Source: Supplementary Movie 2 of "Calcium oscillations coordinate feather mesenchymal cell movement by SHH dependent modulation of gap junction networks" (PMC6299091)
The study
The authors culture back skin from chicken embryos and use calcium imaging, drugs and genetic tools to study ion channels and cell movement in feather buds as they elongate.

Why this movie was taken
It is one of a series testing buds of different stages with high-potassium solution (100 mM KCl), which depolarises cell membranes. This one is from a Hamburger & Hamilton stage 34 embryo. The skin was cut into a one-bud-wide strip and laid on its side, so the bud is seen in side view. Cells carry a virus expressing the calcium sensor GCaMP6s (green, brighter when calcium rises) and mCherry (red, a reference for uneven expression). Left panel: green and red merged. Right panel: the GCaMP6s/mCherry ratio in pseudocolour, apparently blue for low and red for high. KCl arrives by slow bath perfusion, with exchange complete within about 2 min; its start is not marked in the frames seen. Confocal microscope; the printed clock runs 00:00:00 to 00:07:04, read as hours:minutes:seconds. Scale bar 50 µm. Anterior and posterior are not labelled in the frames seen.

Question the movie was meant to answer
Does calcium in the bud change during the KCl test, and if so when and where?

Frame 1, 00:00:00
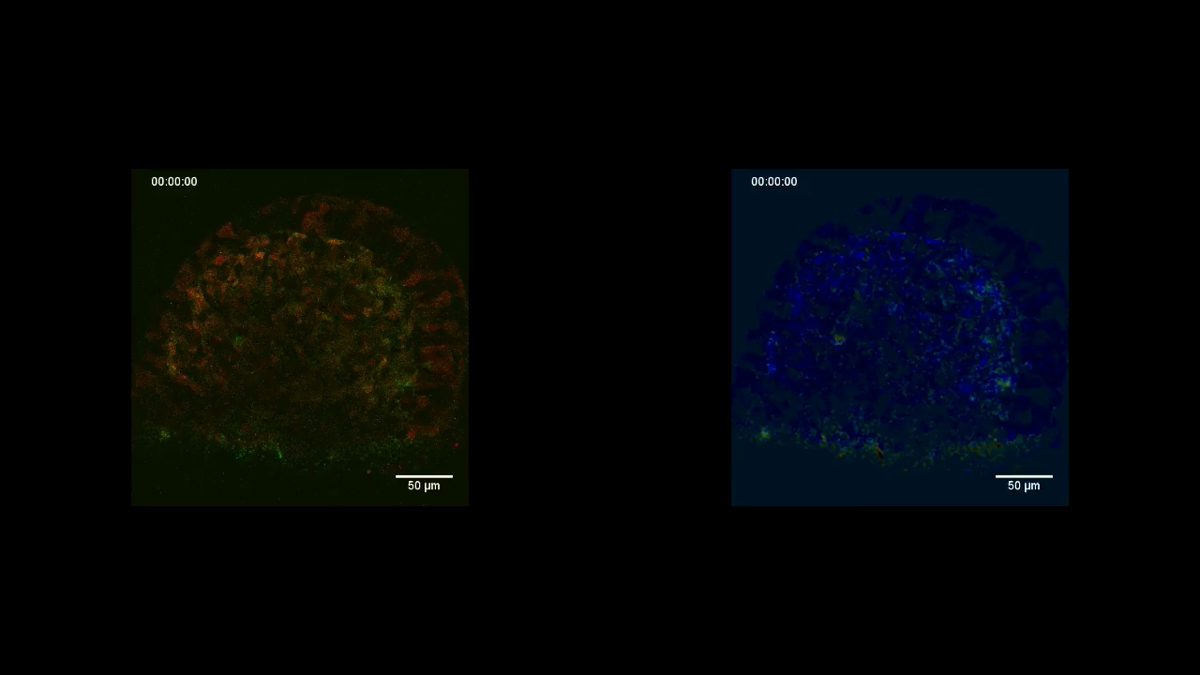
This feather bud is a dome of mesenchyme, the future pulp, under an epithelial cap. As a bud elongates, the two layers exchange growth signals and mesenchymal cells rearrange, giving the bud its anterior-posterior slant. Resting cells keep cytosolic calcium very low by pumping it out or into the ER, so opening calcium channels can raise it within seconds. High potassium reduces the potassium gradient that holds the membrane negative. If these cells carry functional voltage-gated calcium channels, depolarisation should open them and let calcium in; cells without them should respond little. The test therefore asks which cells at this stage are voltage-responsive.

For now the bud is mostly quiet. The outer epithelial cells carry mCherry but have a very low GCaMP6s/mCherry ratio, so their weak calcium signal is not simply a lack of virus. The mesenchymal core is low and patchy, with a modestly higher ratio along one flank just beneath the epithelium and one isolated bright spot deep in the opposite half, probably a cell with raised calcium. That flank could mark the posterior side, but the axis is unlabelled. The raised ratio along the bud's base is less secure, because mCherry is faint there and a small denominator inflates it. One frame cannot separate steady differences from brief transients.

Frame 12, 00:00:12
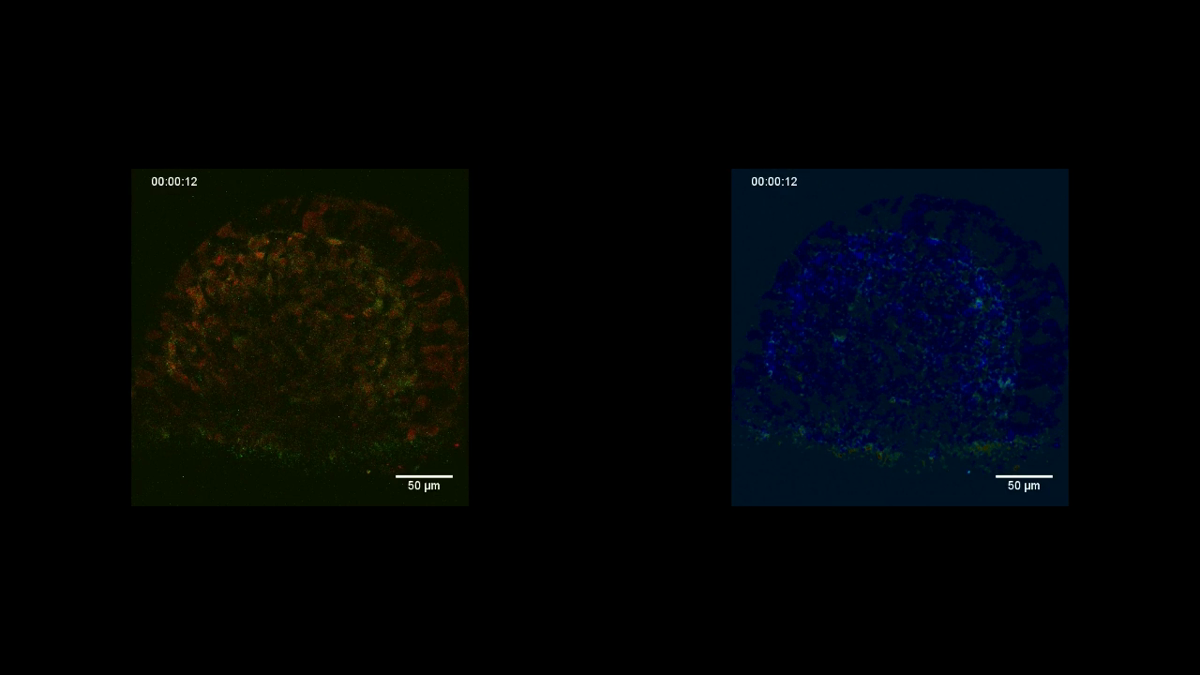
The bud stays at rest over these 12 seconds, with no coordinated calcium rise in either layer. The mesenchyme under the one flank keeps its modestly higher GCaMP6s/mCherry ratio throughout, which favours a lasting regional difference over a chance transient. Those cells may have slightly higher resting calcium or frequent small, unsynchronised signals, though uneven optical depth or sensor expression could contribute. The overlying epithelium remains uniformly low.

The isolated deep cell and a small patch low on that flank both fall in ratio by 6 s and then stay only slightly raised. Pumps returning calcium to the ER or out of the cell could do this in seconds, but the ratio is a little lower across much of the core too, so bleaching or noise may account for part of it. At 12 s one mesenchymal cell higher on the flank brightens in GCaMP6s by about half, well beyond the frame-to-frame flicker, while its neighbours do not. This small single-cell pulse suggests that brief, unsynchronised signals are part of the resting state.

This quiet says nothing yet about voltage-gated channels, since KCl may not have reached the cells.

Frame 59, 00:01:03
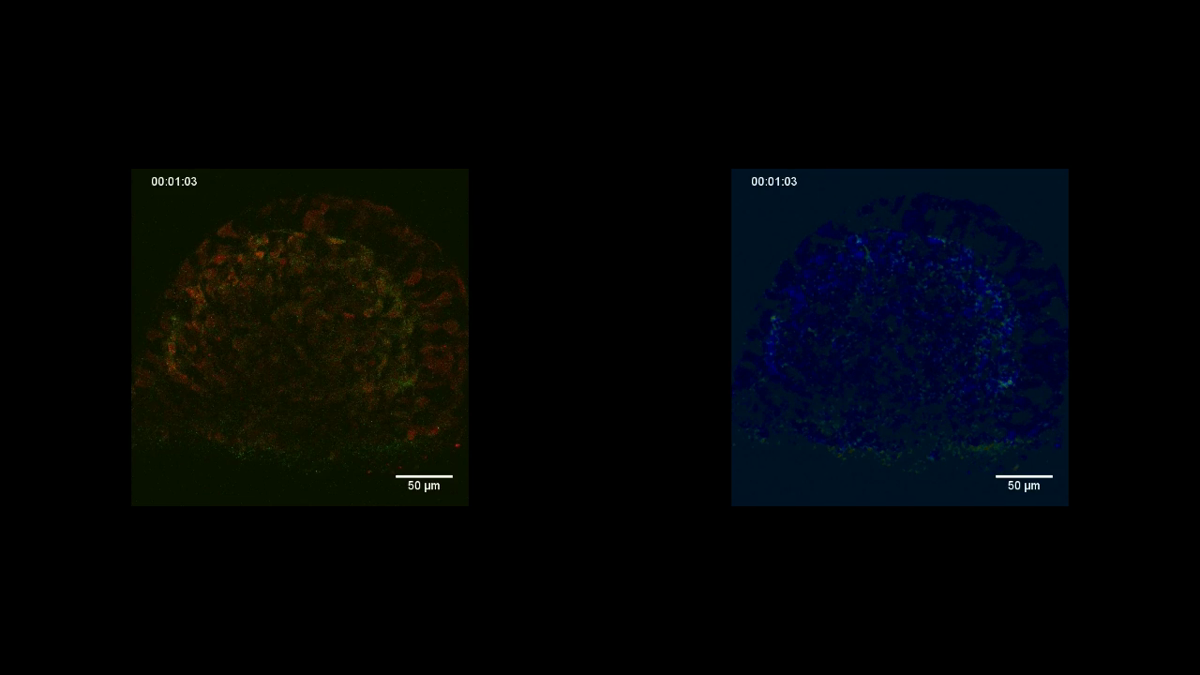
The bud still shows no collective calcium rise, but single cells now fire brief, unsynchronised signals. At 28 s a mesenchymal cell just inside the brighter flank rises in GCaMP6s as well as in ratio, and is back near baseline by 34 s. The epithelium is not wholly silent either: a patch near the base of that flank is raised at 28 s and fading at 34 s, when another cell higher up lights and is gone by 44 s. Low on the flank, a mesenchymal patch peaks near 53 s, then falls.

Such scattered pulses, without visible spread to neighbours, suggest cell-by-cell release from the ER or brief calcium entry, followed by pumping; the movie cannot tell which. Bath-wide depolarisation should instead recruit responsive cells more or less together, so these are probably spontaneous, although KCl may be arriving.

The flank keeps its modest bias while the core's ratio drifts lower, perhaps through GCaMP6s bleaching.

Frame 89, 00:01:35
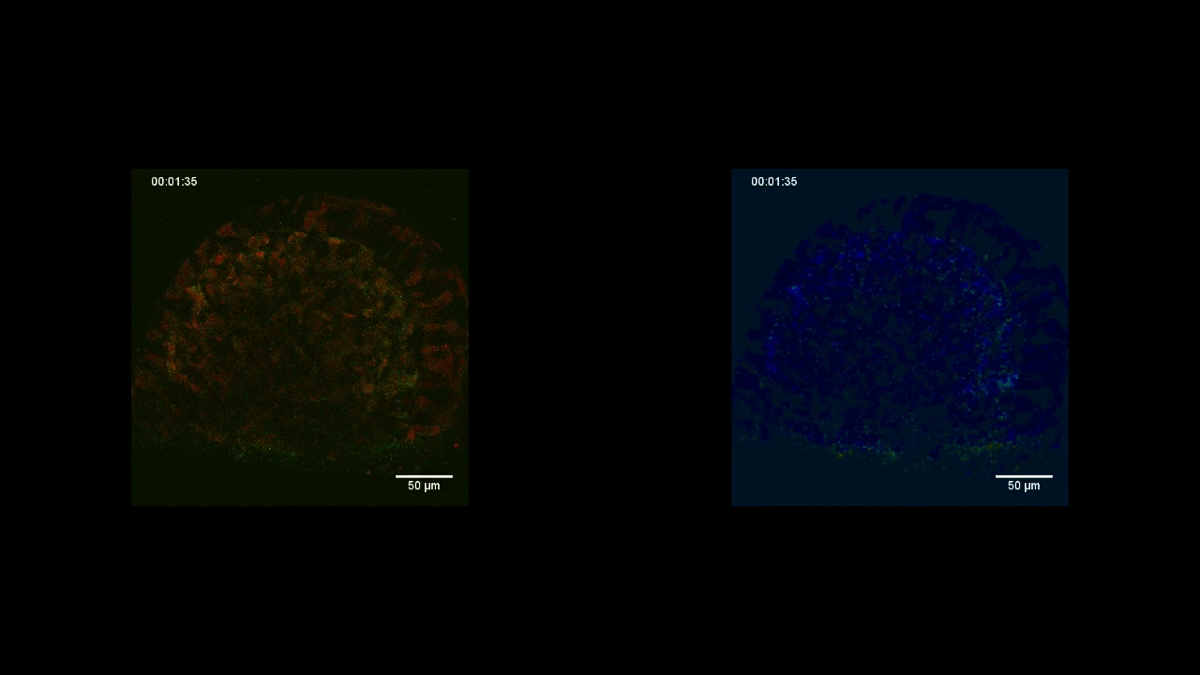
The bud still shows no collective calcium rise, and separate cells keep firing brief signals. A slender mesenchymal cell near the bud tip, just under the epithelium, is raised at 63 s, strongest near 66 s and back near baseline by 79 s. Its bright body and thin extension suggest calcium rising through one elongated cell or a process. A cell on the opposite flank is raised at 63-66 s and quiet by 72 s, and another higher on that side is raised at 95 s. These pulses therefore occur around much of the mesenchymal rim, not only along the brighter flank.

The low patch on that flank behaves differently: it fluctuates but stays raised throughout, so its fall after 53 s was only partial. Sustained calcium entry or repeated small releases could maintain it, as could uneven sensor expression. The epithelium stays low apart from one small flash at its edge near 88 s.

If KCl has arrived, it has not yet produced a detectable bud-wide response; delayed perfusion remains equally possible.

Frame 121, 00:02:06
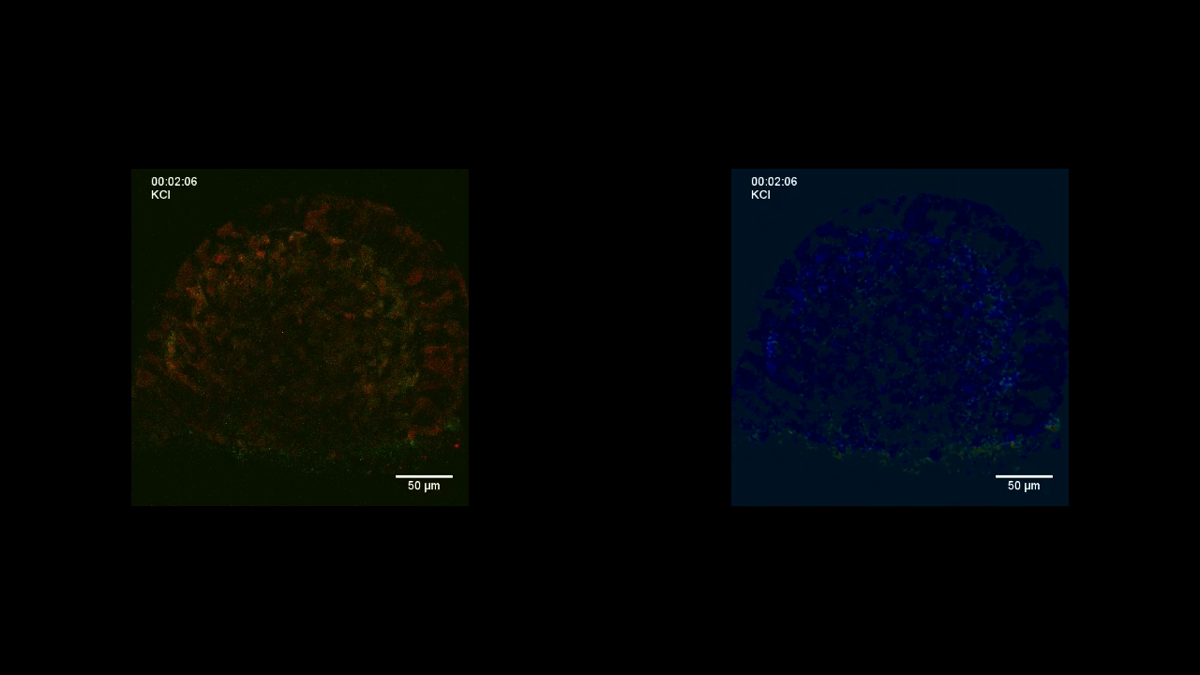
The bud is now entering the KCl test, but its cells show no collective calcium rise yet. The KCl label first appears at 2:00, so the earlier pulses that I thought might coincide with KCl arriving were spontaneous baseline activity. Bath exchange takes about 2 min, so by 2:06 potassium has probably climbed only part of the way and most membranes may still be too negative to open voltage-gated channels.

Single cells keep firing. The cell high on the less active flank peaks at 1:38 and is quiet by 1:44. A rounded cell in the epithelium at the base of the brighter flank rises in GCaMP6s and ratio at 2:00 and is still raised, though weaker, at 2:06, when a mesenchymal cell low on the opposite flank brightens. These could be early responders, but similar pulses occurred before KCl. The persistent patch on the brighter flank has dimmed somewhat by 2:06, so depolarisation is not yet visibly driving its calcium up.

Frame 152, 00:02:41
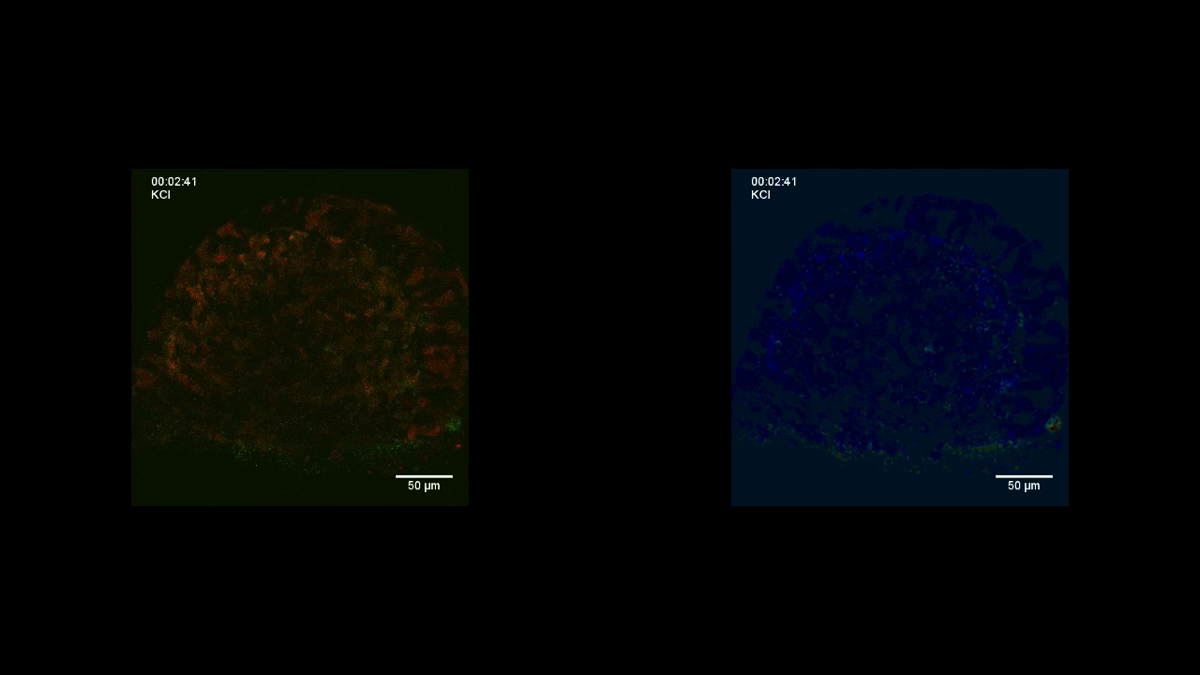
About 40 s into the KCl perfusion, the bud still shows no collective calcium rise; instead its mesenchyme begins to lose calcium signal together. After a slow drift until about 2:28, GCaMP6s drops by roughly a quarter to a third along the brighter flank by 2:41, with a comparable fall in the core. mCherry barely changes, and the epithelium and opposite rim stay nearly level. This is opposite to what voltage-gated entry would do and too abrupt and regional for bleaching alone. Partial depolarisation is probably weakening the electrical pull on calcium through channels open at rest; in T cells, depolarisation reduces entry through CRAC channels in this way (PMC7781540). The movie does not identify the channel.

Single cells keep firing on top of this. The rounded epithelial cell at the base of the brighter flank falls quiet by 2:13, then fires again at 2:41 with a stronger GCaMP6s signal and the highest ratio in the bud. The slender mesenchymal cell just inside the flank, which pulsed at 28 s, fires weakly near 2:32, and a small spot deep in the core appears by about 2:25 and is still raised at 2:41. Repeated release and refilling of the ER could produce such pulses; their neighbours do not follow. The cell low on the opposite flank fades from its 2:06 peak. Exchange is incomplete, so a later response remains possible.

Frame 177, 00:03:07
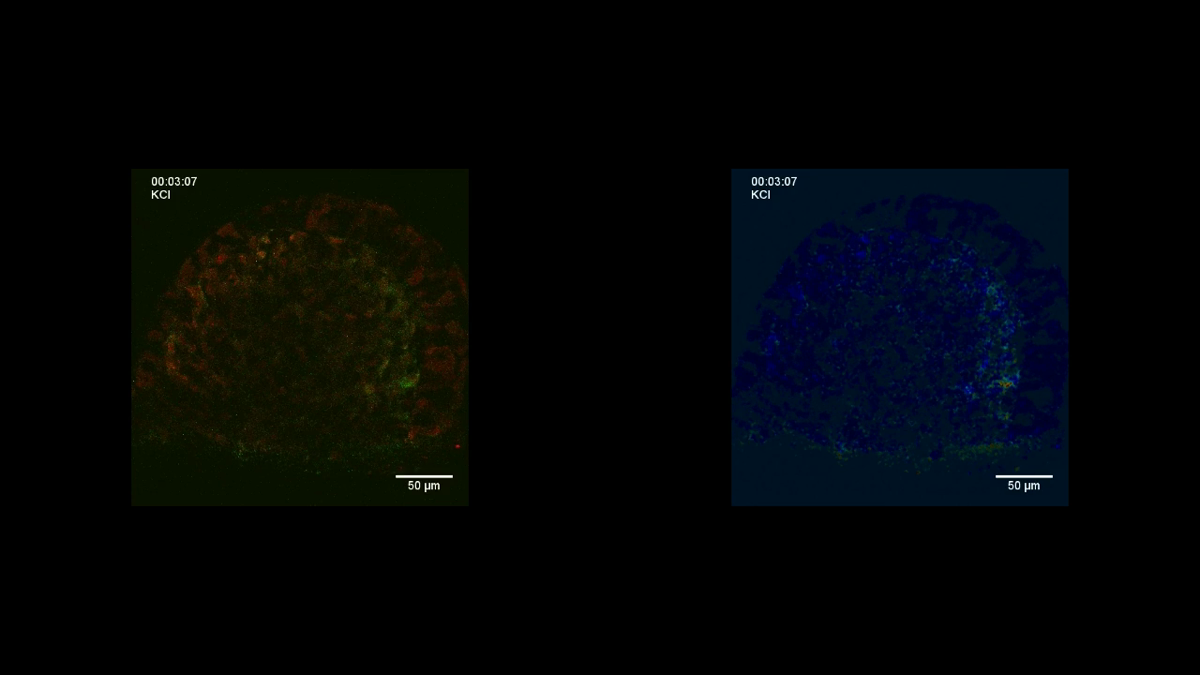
The mesenchyme now turns from a dip to the bud's first collective calcium rise, about a minute into KCl. Its decline reaches bottom near 2:48, with GCaMP6s about 30% below its level at 2:18-2:29 in both the brighter flank and the core, but only about 10-13% lower in the epithelium and opposite flank. Then the low patch leads, brightening by 2:54 and strengthening through 3:00 as weak signals appear higher up. By 3:07 a band of cells beneath the epithelium is raised along much of that flank. GCaMP6s itself brightens, so a shrinking mCherry denominator is not the cause.

The dip followed by a rise fits two effects of climbing potassium: mild depolarisation first reduces calcium entry through channels open at rest, and stronger depolarisation then opens voltage-gated calcium channels. That sequence is a guess, since voltage is not reported. The low patch may simply reach threshold first. Gap-junction coupling or ER release could also help spread or amplify the signal. The epithelium and opposite flank stay low, so these cells probably differ in channels or excitability, though uneven KCl delivery remains possible.

The epithelial cell at the base goes quiet by 2:48 and the deep core spot by about 2:54, so both look like isolated pulses.

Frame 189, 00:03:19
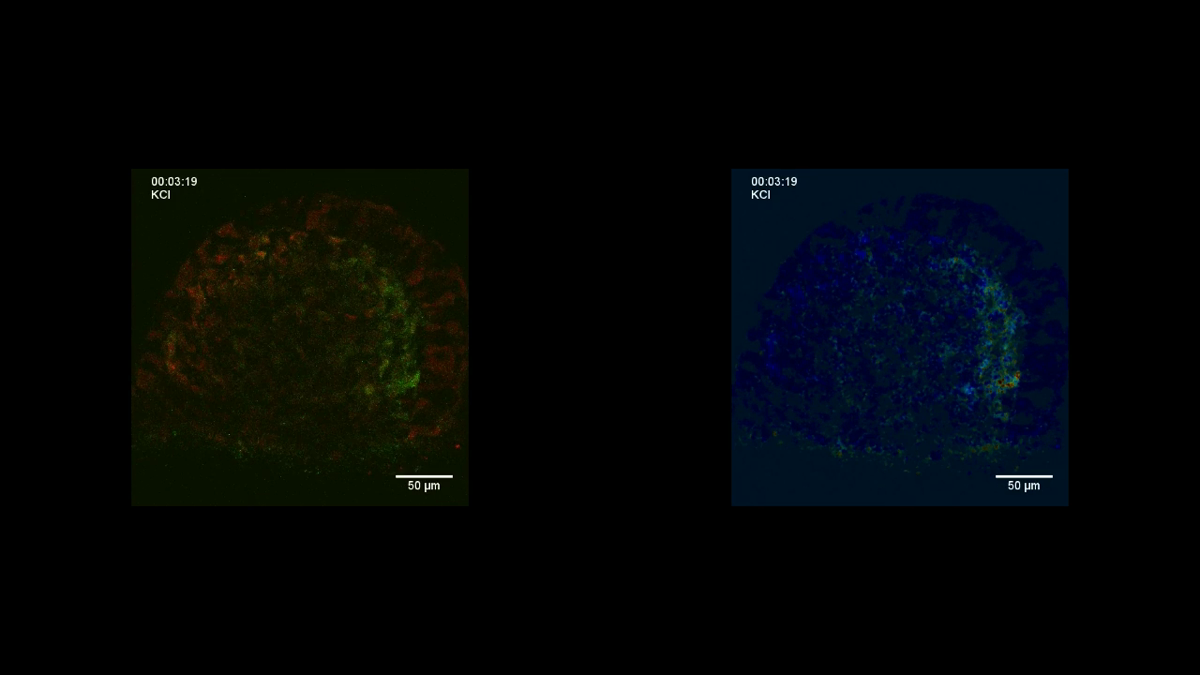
The collective calcium rise is building and widening through the mesenchyme of the responding flank, about 80 s into KCl. Cells along the subepithelial band brighten in GCaMP6s and ratio more or less together and stay raised, and by 3:16 the band reaches up toward the bud tip. The low patch remains the strongest. Unlike the earlier brief pulses, this steady ramp with no decay suggests calcium entry outpacing pumping as potassium climbs and more voltage-gated channels open, possibly amplified by ER release. No clear front travels cell to cell, so coupling need not be the main driver.

The core's ratio also rises weakly, most next to the band and fading toward the opposite flank. Responsiveness may therefore be graded, although out-of-focus light could add to the core signal.

The epithelium directly over the responding cells stays low. It probably meets the same potassium, so its silence points to few functional calcium channels rather than poor delivery. For the quiet opposite flank, slower delivery is still possible.

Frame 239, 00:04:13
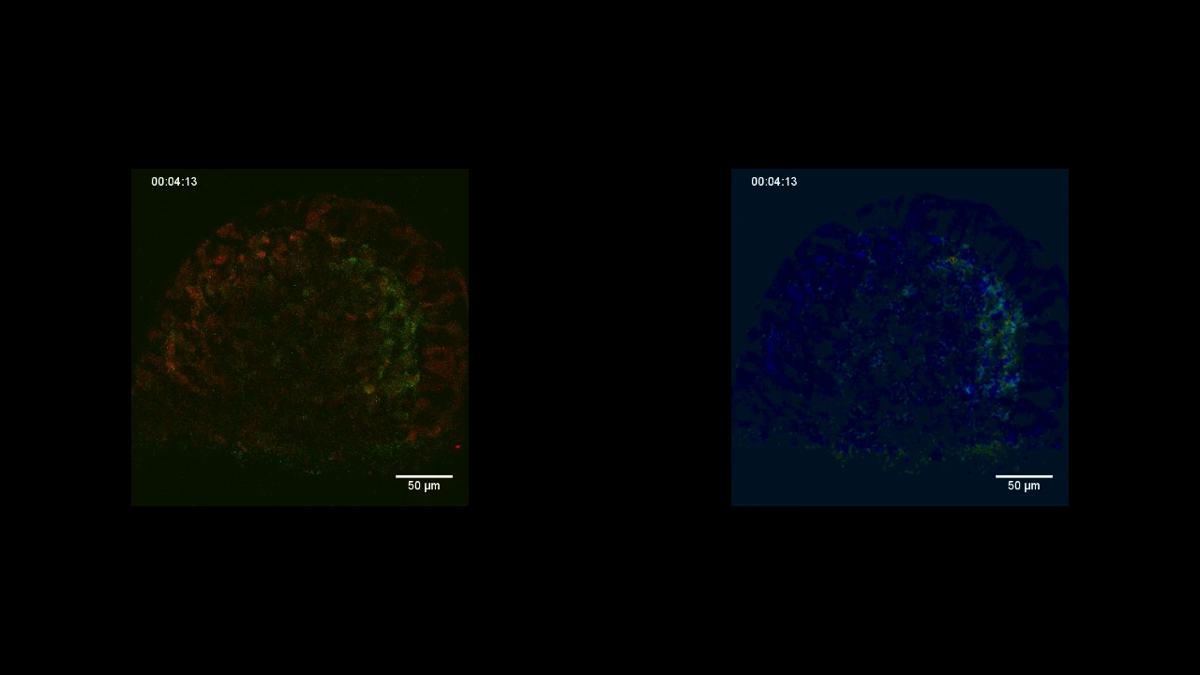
The flank mesenchyme reaches a plateau and starts to recover before KCl is switched off. Calcium along the subepithelial band is highest from about 3:26 to 3:45, with GCaMP6s nearly four times its 2:48 low, and slips by 3:54 while the KCl label is still on. The strongest spots shift from the low patch to cells midway up, so individual cells peak at different times within a shared response. By 4:04 the label is gone. The low patch, first to rise, has already dropped sharply, and by 4:13 most of the band is weaker but still above its pre-KCl level. One cell near the tip brightens against this trend.

A decline that begins under continued KCl points to calcium-channel inactivation and pumping as its first cause, with repolarisation adding to it as potassium washes out slowly. The core's weak rise also fades, though one cell there stays raised, peaking near 3:54.

The opposite flank is not wholly silent: a small cell group at its edge rises at 3:29-3:35 and falls by 3:45, resembling a spontaneous pulse rather than the sustained band response. The epithelium over the band remains low.

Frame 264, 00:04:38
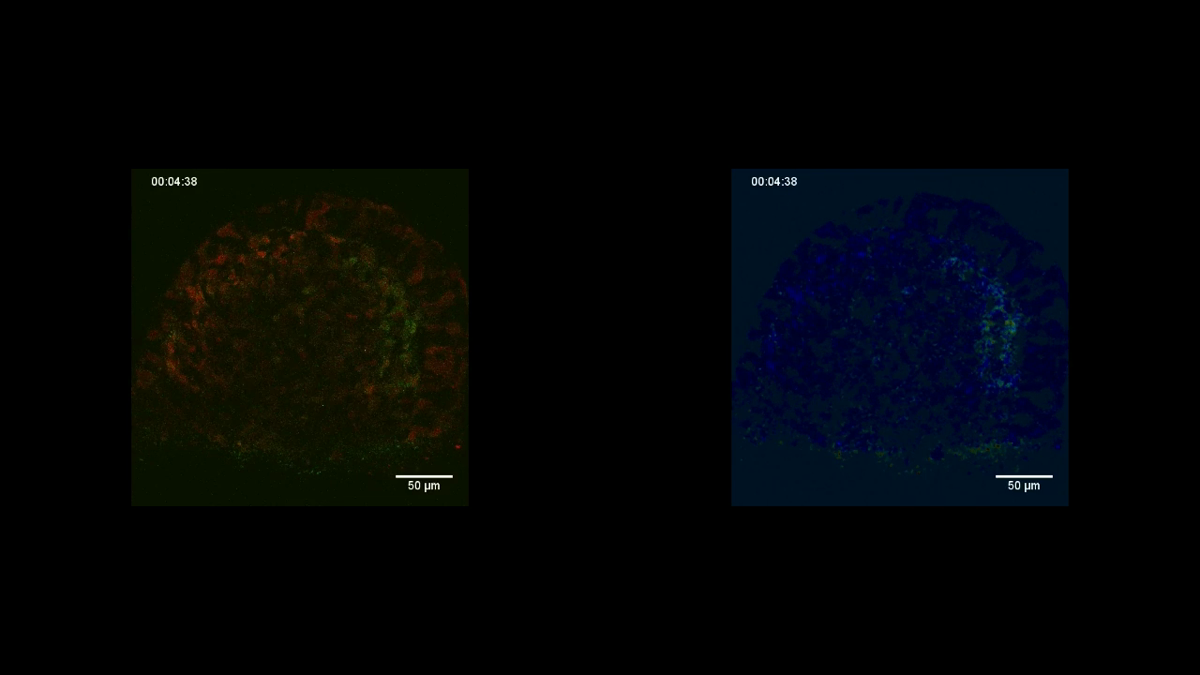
The flank mesenchyme keeps clearing calcium, slowly and mostly together. The subepithelial band's decline pauses until about 4:19, then both GCaMP6s and the ratio fall through 4:38. Cells midway up the flank stay highest, while the upper band and low end weaken more. The cell near the tip also fades gradually: it is still raised at 4:35 and weaker, though not back to baseline, at 4:38.

GCaMP6s usually reports a fall in calcium within a second or two, so a decline over tens of seconds is probably not sensor lag. More likely, calcium entry is shrinking gradually as channels inactivate and potassium washes out, while pumps remove the excess. The mid-flank cells may have more channels, slower pumping or later washout; the movie cannot separate these.

The core fades to near background, and the epithelium and opposite flank show no collective rise. Bleaching may add to the dimming, but the response stays confined to the same flank as it recovers.

